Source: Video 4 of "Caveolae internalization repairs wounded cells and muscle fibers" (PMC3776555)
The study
The authors injure cultured cells and muscle fibers, with the pore-forming toxin streptolysin O (SLO) or mechanically, and study how the plasma membrane is resealed, including whether caveolar proteins such as caveolin-1 (Cav1) have a part in it.

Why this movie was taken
It is the live dye-entry assay for cells with or without Cav1 knockdown. NRK cells received control siRNA (top row) or Cav1 siRNA (bottom row). Columns, left to right: no SLO; SLO without Ca2+; SLO with Ca2+. Ca2+ was varied because earlier work linked it to repair. SLO was bound at 4°C, then cells were moved to 37°C and FM1–43 was added. Green is FM1–43, a lipophilic dye that labels the plasma membrane from outside and can reach the cell interior if the membrane is open. Spinning disk confocal, 1 frame every 3 s for about 4 min; the clock is printed in the top left panel. Scale bar 18 µm.

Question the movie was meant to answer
Where is FM1–43 over time in each of the six conditions, and does its distribution depend on SLO, Ca2+ or Cav1 siRNA?

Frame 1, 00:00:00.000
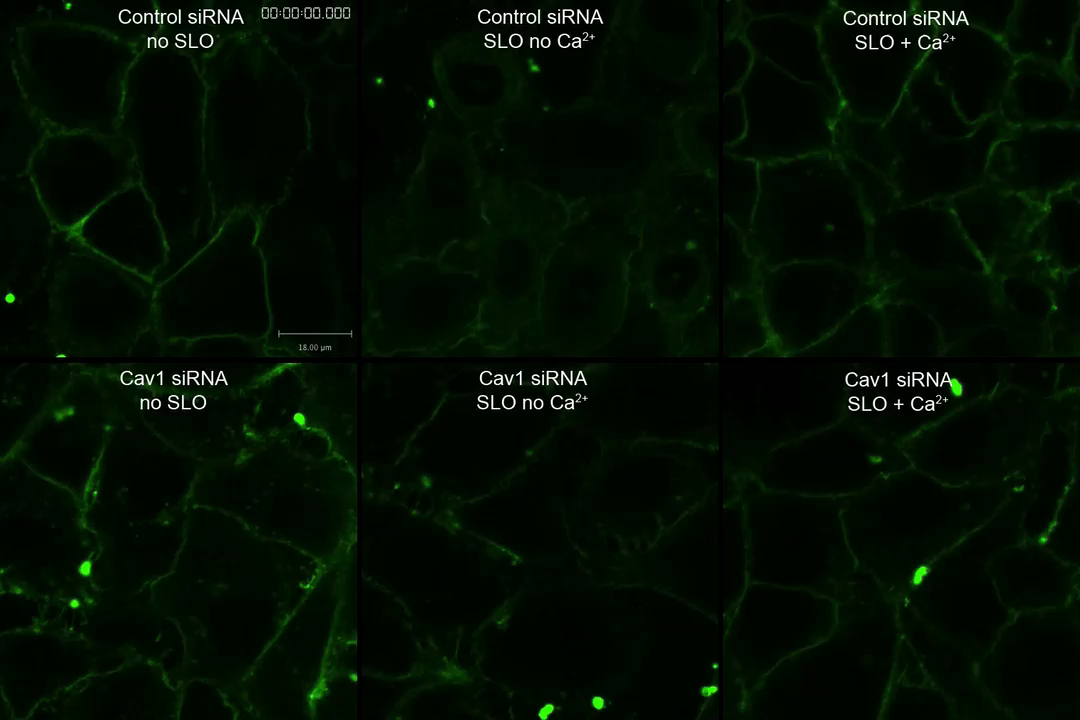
These NRK cells form an epithelial sheet whose plasma membranes normally keep FM1-43 out: the charged dye inserts into the outer leaflet, fluoresces in lipid and cannot readily flip across, so an intact cell is outlined and dark inside, apart from dye taken up by endocytosis. SLO binds membrane cholesterol in the cold and, on warming, assembles into pores tens of nanometres wide that let dye through to internal membranes. In other work, Ca2+ entering through such wounds triggers lysosome exocytosis and rapid endocytosis that reseal the cell within tens of seconds. Cav1 builds caveolae, so its knockdown tests whether they contribute.

At time zero most cells still exclude the dye. FM1-43 follows the cell-cell borders around dark cytoplasm in both no-SLO panels, in both SLO + Ca2+ panels and in most Cav1-depleted cells without Ca2+. Control cells given SLO without Ca2+ differ slightly: several show a faint cytoplasmic haze around a darker nucleus, probably the first dye entering through open pores. Their borders are also weak, so focus or labelling could contribute. The intense blobs, present even without SLO, are probably dye-loaded debris or dead-cell fragments and are not evidence of wounding. Nothing yet separates Cav1-depleted from control cells in Ca2+.

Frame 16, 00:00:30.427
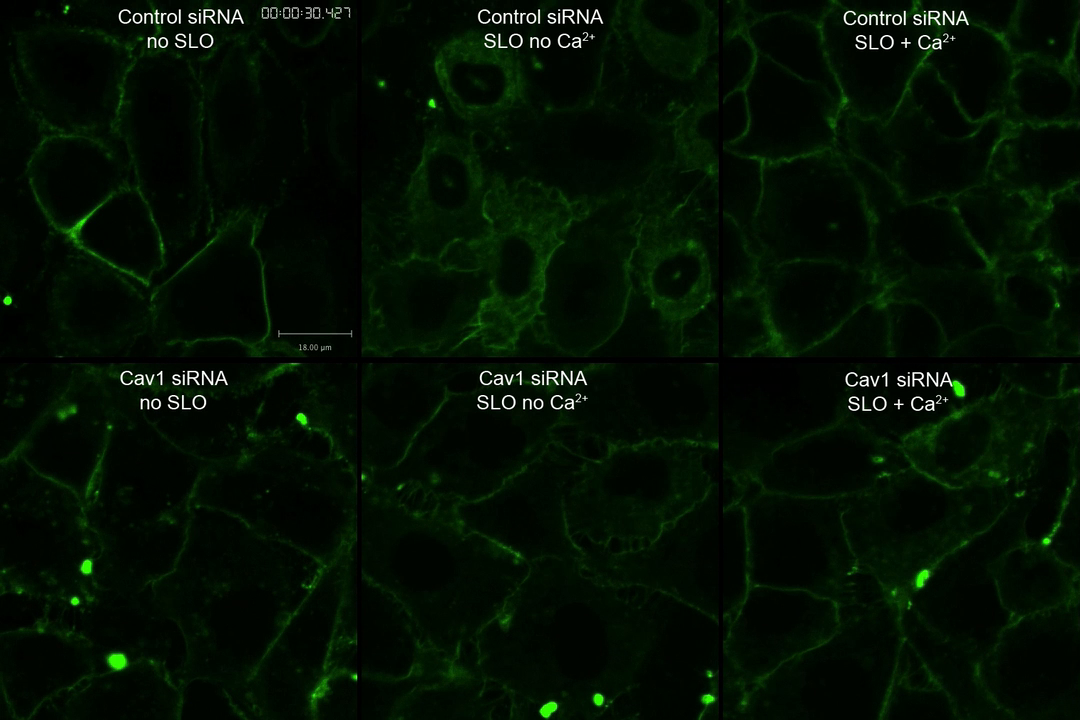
SLO pores are now admitting FM1-43 into wounded cells. Without Ca2+, several control cells stain progressively over these 30 s: dye fills the cytoplasm in a mesh around dark nuclei, as expected if it is partitioning into ER and other internal membranes. In some, the nuclear rim and a spot within the nucleus also stain, the spot perhaps an envelope infolding or nucleolus. This supports the earlier reading of the haze as dye entry. Some neighbours remain dark, so pore number or opening time probably varies between cells.

Cav1-depleted cells without Ca2+ show weaker, later cytoplasmic staining that now outlines their nuclei. With Ca2+, control cells still exclude the dye, whereas one Cav1-depleted cell has gained haze around its nucleus since about 12 s and has roughly doubled its cytoplasmic signal by now, with a first small bright body beside the nucleus. The cell below it has a fainter haze that outlines its nucleus. That could mean slower resealing, but two cells cannot separate this from uneven wounding. Both no-SLO sheets remain largely dark inside, so knockdown alone does not make the membrane leaky.

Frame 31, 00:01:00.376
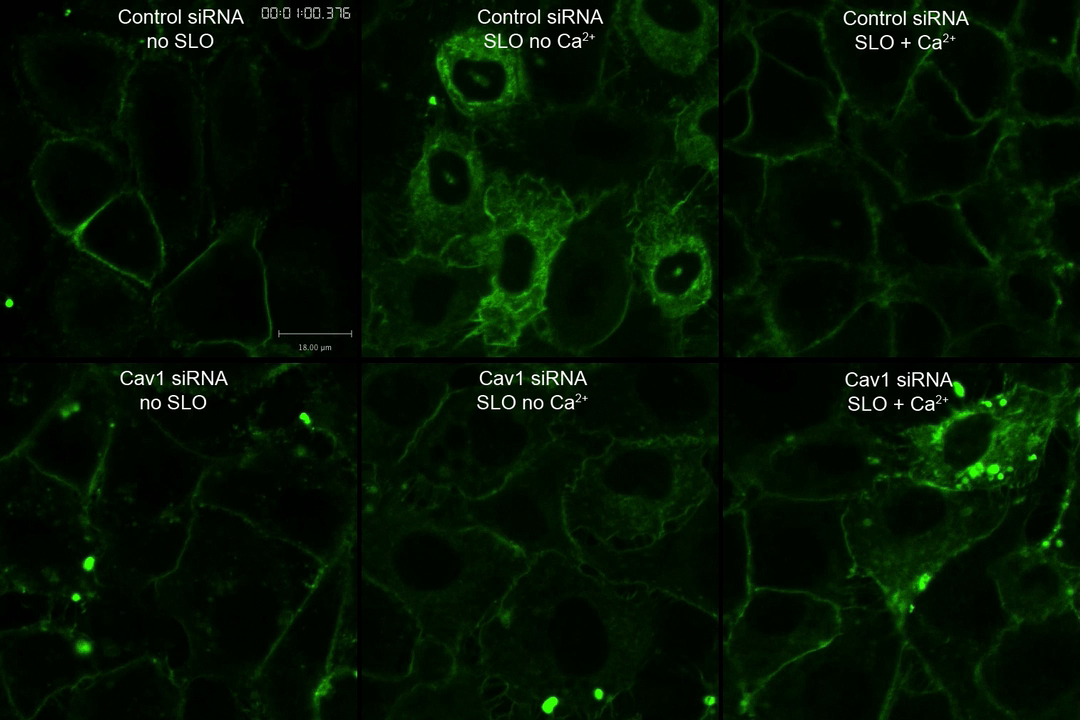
The Cav1-depleted cell that was hazy in Ca2+ now appears to be failing to keep its membrane barrier. FM1-43 spreads through its cytoplasm and around the nucleus at an increasing rate, nearly tripling over these 30 s, which suggests that pores remain open or new ones keep forming. The single bright body beside the nucleus is joined by several intense round bodies from about 36 s; these could be swollen organelles, endocytic vacuoles or lipid-rich bodies. Its margin also becomes spiky, with strands bridging small gaps to its neighbour, as if it is retracting, perhaps because Ca2+ overload drives contraction. Two more cells are beginning to leak: the cell below brightens by about half and gains a first round body from about 54 s, and a smaller neighbour now has haze outlining its nucleus. Other neighbours stay dark, so the defect is not yet sheet-wide.

Control cells in Ca2+ still exclude dye, consistent with resealing, although pore formation is not seen directly. Without Ca2+, already permeable control cells keep loading internal membranes while some neighbours remain dark. Cav1-depleted cells without Ca2+ gain only modest haze, so wounding probably varies between fields and knockdown does not simply increase entry. Both no-SLO sheets stay largely dark inside.

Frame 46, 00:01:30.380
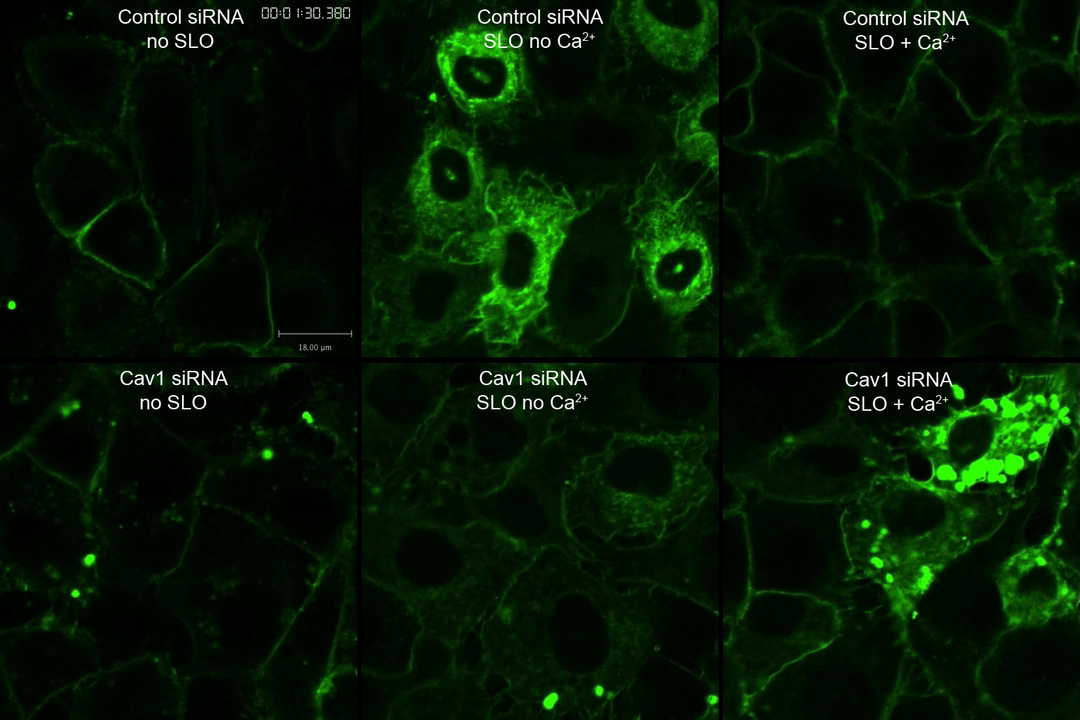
Barrier failure now involves at least three Cav1-depleted cells in Ca2+, so it is no longer one unlucky cell. In the first, the FM1-43-rich bodies enlarge and crowd into clusters beside the nucleus. By about 72 s a smooth-edged dark space has opened where this cell meets two neighbours. It is at least as dark as the unstained cells and lies on the border already crossed by strands and small gaps, so it is probably a space left as the cells pull apart, though a bleb or water-filled vacuole is not excluded. The cell below goes from one round body to several after about 75 s, and the third, hazy since about 60 s, loads steeply around its nucleus from about 80 s. This staggered course fits differing pore loads or repair being overwhelmed at different times.

Permeable control cells without Ca2+ keep brightening, but their dye stays in a mesh with no such bodies, even at similar brightness. The bodies may therefore need Ca2+ influx, for example through ER vesiculation or endocytic swelling, although knockdown also differs between these panels.

Control cells in Ca2+ still exclude dye, strengthening the case for a Cav1-dependent repair defect. Cav1-depleted cells without Ca2+ gain only faint perinuclear mesh, so unequal wounding remains a caveat. Cells without SLO stay largely dark inside.

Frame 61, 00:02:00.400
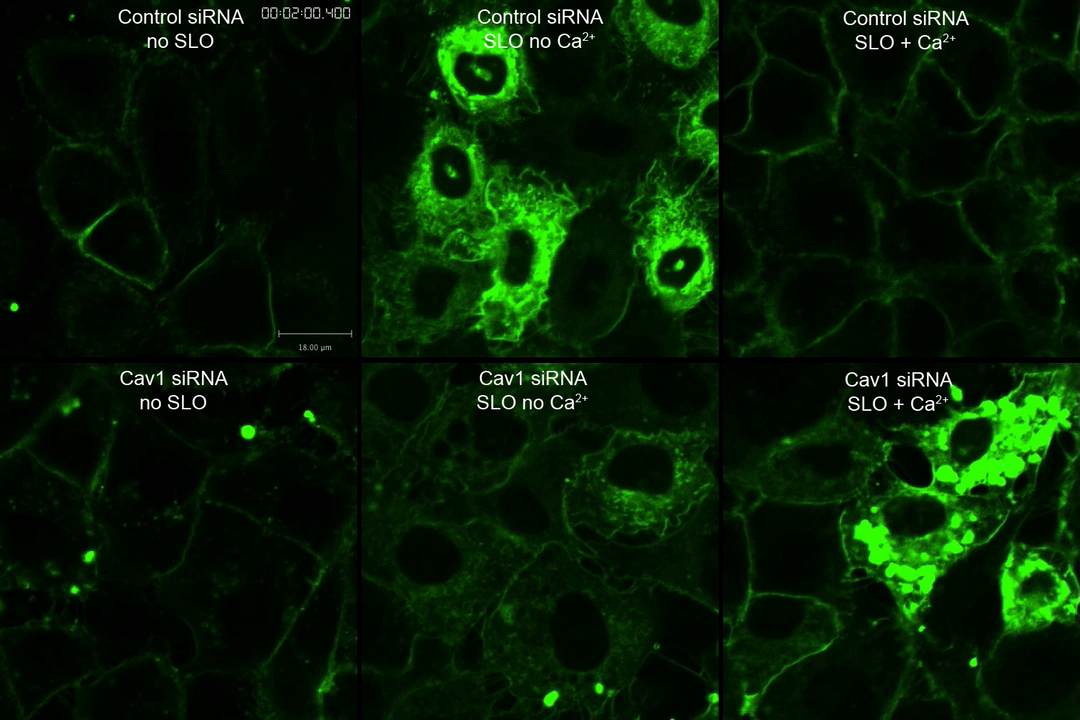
The Cav1-depleted cells in Ca2+ now share one course of injury. The second cell repeats the first about 45 s later: its scattered round bodies enlarge and multiply, and after about 108 s they crowd into a crescent beside and below the nucleus. The signal saturates there, so fusion cannot be told from crowding. The third cell loads FM1-43 all around its nucleus. The dark space beside the first cell widens from about 7 to 10 µm across, close to nuclear size, and strands now span its edge toward the upper-left neighbour. That favours a gap opening between retracting cells, its strands perhaps being retraction fibres, over a swelling bleb. Several neighbours remain dark or only hazy.

Permeable control cells without Ca2+ also load further, still as a mesh. Cav1-depleted cells without Ca2+ gain about a third to a half in signal but stay far dimmer than the failing cells in Ca2+, so Ca2+ accompanies heavier loading after knockdown but exclusion in controls. Ca2+ entry may therefore do damage when resealing fails, although unequal pore loads could contribute. Control cells in Ca2+ and both no-SLO sheets stay dark inside.

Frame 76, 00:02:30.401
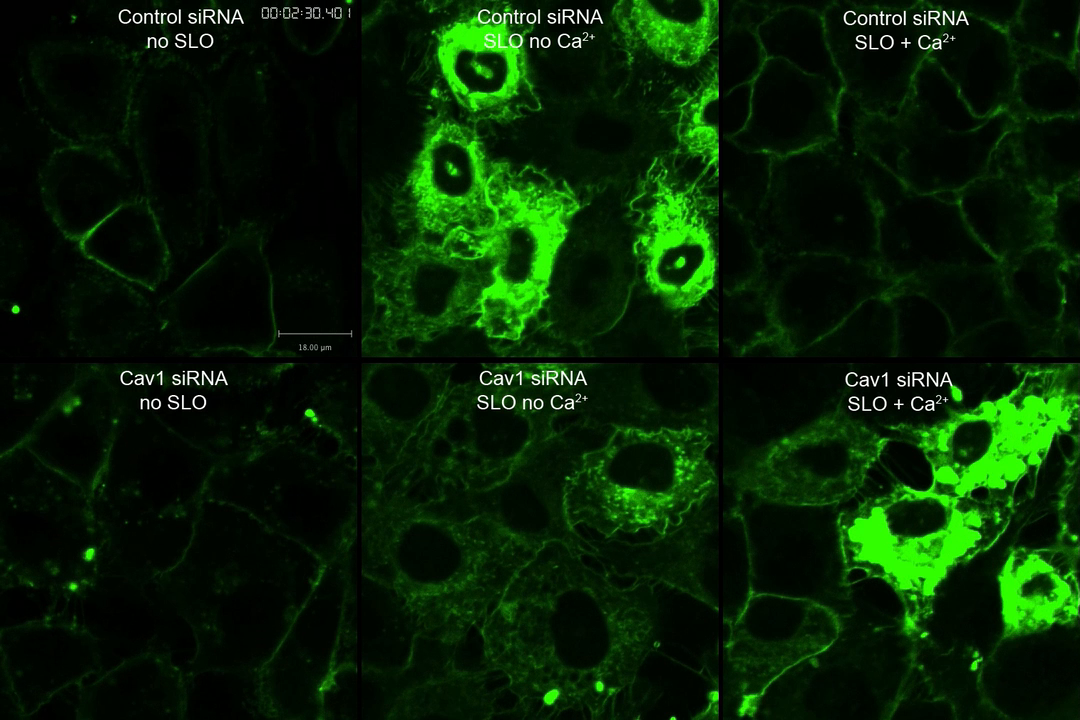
The Cav1-depleted cells in Ca2+ keep losing their barrier. In the second cell, FM1-43-rich bodies fill most of the cytoplasm around a still-dark nucleus, merging into one saturated mass by about 2:15-2:24. The upper-left neighbour, previously only hazy, now shows a perinuclear mesh, so it is probably permeable too, with a smaller pore load or later failure.

Several fine strands cross the dark space between this neighbour and the swollen cells, and similar spaces border the second cell. They resemble retraction fibres left as cells contract, which strengthens the reading of a gap between cells. The largest space has widened only a little more, so most of the pulling apart there seems to be over.

Cav1-depleted cells without Ca2+ now stain clearly, especially one cell with a bright mesh and small puncta. SLO evidently opened these membranes too, yet large bodies are absent, supporting Ca2+-dependent damage, although their lower dye load remains a caveat. Permeable control cells without Ca2+ brighten modestly. Control cells in Ca2+ and both no-SLO sheets still exclude dye.

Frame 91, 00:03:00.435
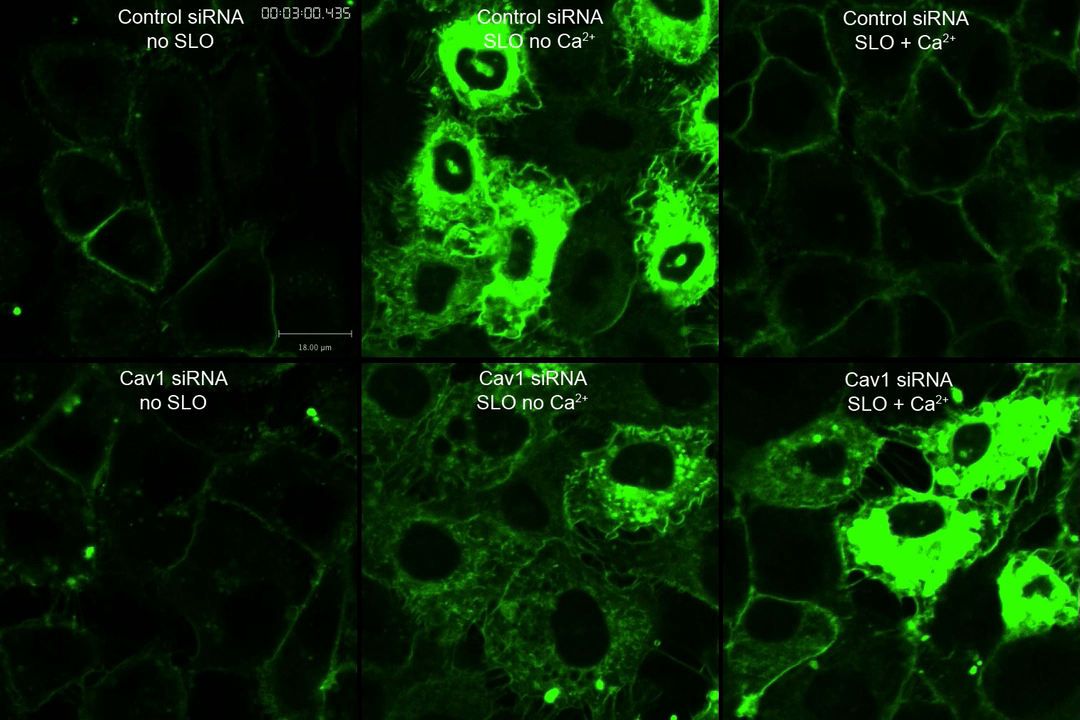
Barrier failure is still spreading among the Cav1-depleted cells in Ca2+. The third cell's FM1-43 signal has gone from patchy to nearly solid around its nucleus, with a lumpy edge, and the upper-left neighbour now carries a few distinct round bodies within its perinuclear mesh. That neighbour seems to be starting the course the others took, more slowly, probably with fewer open pores. The first two cells are saturated, so further loading there cannot be read.

Without Ca2+, Cav1-depleted cells load faster than before. The brightest gains mesh and round puncta beside its nucleus, and others show clearer networks. I would therefore soften the idea that round bodies need Ca2+ influx: small ones form without added Ca2+, and Ca2+ may instead promote their growth and crowding. Heavily loaded control cells without Ca2+ still show mainly threads and mesh, so dye load alone does not explain the large bodies.

Control cells in Ca2+ and both no-SLO sheets still exclude dye.

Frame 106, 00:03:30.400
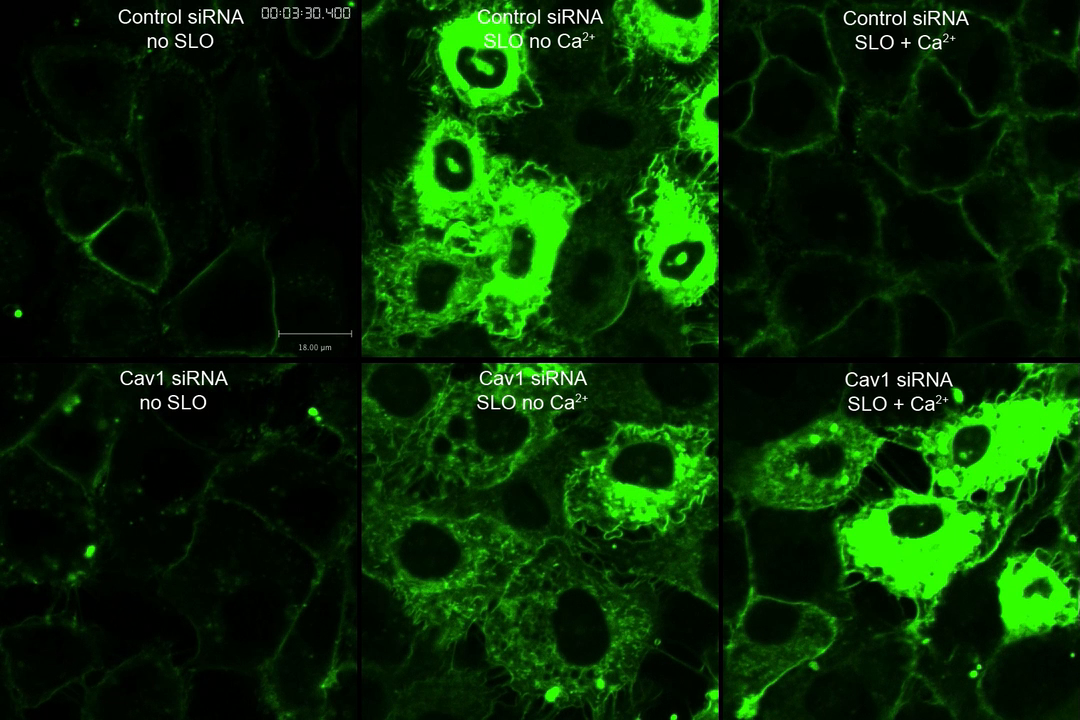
The SLO-wounded cells are still taking up FM1-43, so without Ca2+ membranes remain open more than three minutes into the recording. Cav1-depleted cells without Ca2+ gain faster than before: the most loaded one approaches saturation below its nucleus, and its neighbours' perinuclear networks brighten by about a third and sharpen. Less-loaded control cells without Ca2+ also brighten modestly, while their saturated neighbours can no longer report entry.

Among Cav1-depleted cells in Ca2+, the upper-left neighbour brightens by about 40%, faster than in the preceding half minute. Its few round bodies enlarge and irregular clumps join them beside the nucleus, though it has not filled as the first two cells did. It seems to be following their course more slowly, probably with fewer pores. Because dye bound to internal membranes stays trapped, resealing would appear as a plateau rather than clearing, and this cell shows none. The faintly stained lower-left cell also keeps gaining slowly, by about a fifth, so it too probably still leaks, although limited repair could be holding the rate down. The defect therefore looks uneven in severity from cell to cell.

Control cells in Ca2+ and both no-SLO sheets still exclude dye.

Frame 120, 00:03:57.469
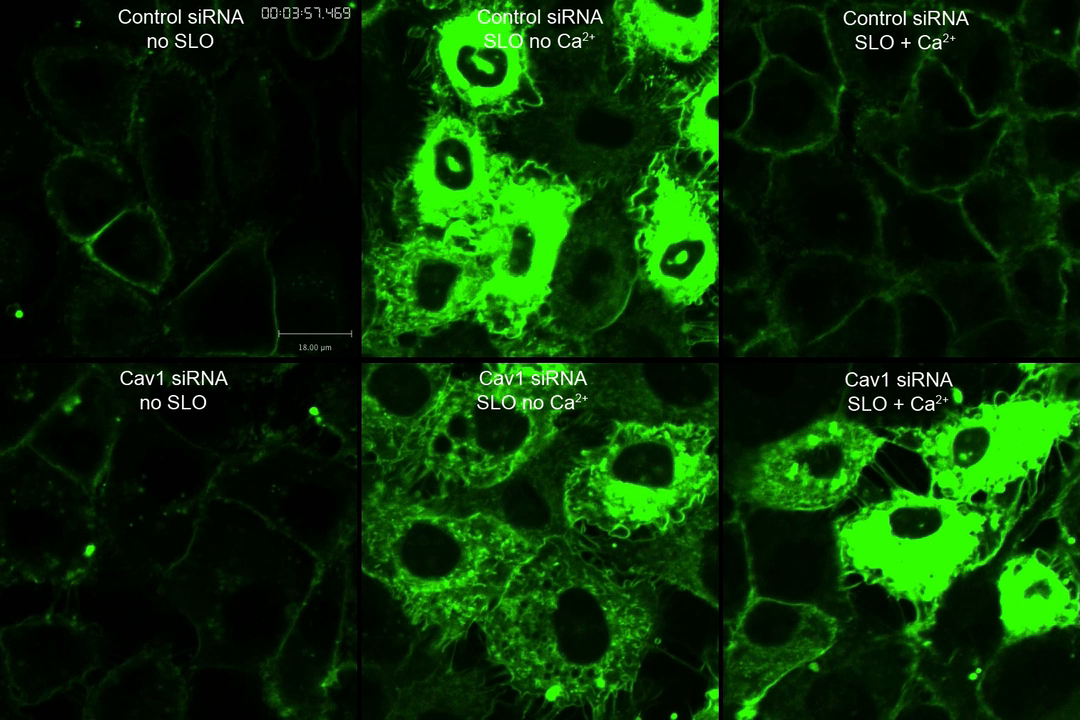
SLO-wounded cells remain permeable to the end, nearly four minutes into the recording. Without Ca2+, Cav1-depleted cells keep loading FM1-43 with no sign of slowing outside the saturated zone: their perinuclear networks sharpen, and the saturated zone beneath the brightest cell's nucleus expands. Control cells without Ca2+ that had stayed faint also keep gaining cytoplasmic haze, by roughly a sixth over this interval, so even lightly wounded membranes probably still leak.

Among Cav1-depleted cells in Ca2+, the upper-left neighbour's mesh and round bodies brighten by about another third around its nucleus. With no plateau, there is no sign that it has fully resealed. The faint lower-left cell also gains slowly, by about a tenth or more, which fits slow leakage better than completed resealing.

Control cells in Ca2+ exclude dye throughout, and neither no-SLO sheet fills. Internal dye thus depends on SLO, and exclusion in Ca2+ depends on Cav1, consistent with Cav1 or caveolae supporting Ca2+-dependent resealing, probably by removing damaged membrane. The movie shows no caveolae or pore removal, and unequal wounding between fields remains possible.

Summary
An intact NRK plasma membrane keeps FM1-43 in its outer leaflet. SLO pores let the dye reach internal membranes, where it accumulates until the wound is resealed. At 0:00 most cells were outlined and dark inside. By 0:30 several control cells without Ca2+ were loading dye as a mesh around the nucleus. They kept loading, and some saturated by about 3:00, while a few neighbours stayed faint but still rose several-fold. Cav1-depleted cells without Ca2+ loaded more slowly, becoming clearly stained by 2:30–3:57.

With Ca2+, control cells excluded dye throughout, as expected if Ca2+-triggered repair was fast (within 30 s in other work, PMC4814109). Cav1-depleted cells in Ca2+ failed one after another: the first was hazy from about 0:12, the second by 0:30 and the third by 1:00, the latter two loading steeply after about 1:20, and a fourth more slowly. Three filled with saturated, dye-rich material by 3:00, and spaces crossed by fine strands, opening from about 1:12, suggest they contracted. The faint lower-left cell brightened slowly throughout, so slow leakage is likelier than resealing. Neither no-SLO sheet filled.

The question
Without SLO, FM1-43 stays mainly at cell borders, with scattered puncta, whether or not Cav1 is depleted (0:00–3:57). With SLO and no Ca2+, dye enters many cells of both types, early in controls (1:00) and later after knockdown (3:00). With SLO and Ca2+, control cells exclude dye, whereas several Cav1-depleted cells load heavily (1:00, 2:00, 3:00).

Distribution therefore depends on SLO, on Ca2+ in control cells, and on Cav1 siRNA when Ca2+ is present. The movie answers this clearly for these fields, but only partly supports a role for Cav1 in repair: there is one field per condition, wounding is uneven, and resealing itself is not seen. How Cav1 would act is also open: after a related toxin, listeriolysin O, Cav1 depletion impaired repair although pores were not seen to be taken up with caveolae (PMC6215411).

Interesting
Large round FM1-43-rich bodies crowd the cytoplasm of Cav1-depleted cells in Ca2+ (1:00–2:00), while control cells without Ca2+ keep mainly a mesh at similar brightness. Ca2+ may fragment the ER, as Ca2+ influx does in neurons (PMC2668765), or drive endocytic swelling when repair fails. Moderate confidence in the difference, low in the cause. Test with ER and endosome markers, and by adding Ca2+ late to permeable control cells.

Without Ca2+, Cav1-depleted cells load more slowly than the brightest controls (1:00, 2:00). Losing Cav1 might alter accessible cholesterol and so SLO binding or pore assembly, but Cav1-null and wild-type fibroblasts were equally permeabilized by SLO without Ca2+ (PMC7725609), so the fields probably just differ. Low confidence. Test by measuring bound SLO and propidium iodide entry per cell across many fields.

Several permeable control cells without Ca2+ show a bright spot inside an otherwise dark nucleus (0:30–3:57). It could be an envelope infolding or dye bound to nucleolar RNA. Fairly sure it exists, unsure of its identity. Test with lamin and nucleolar markers in z-stacks, and RNase treatment of permeabilized cells.

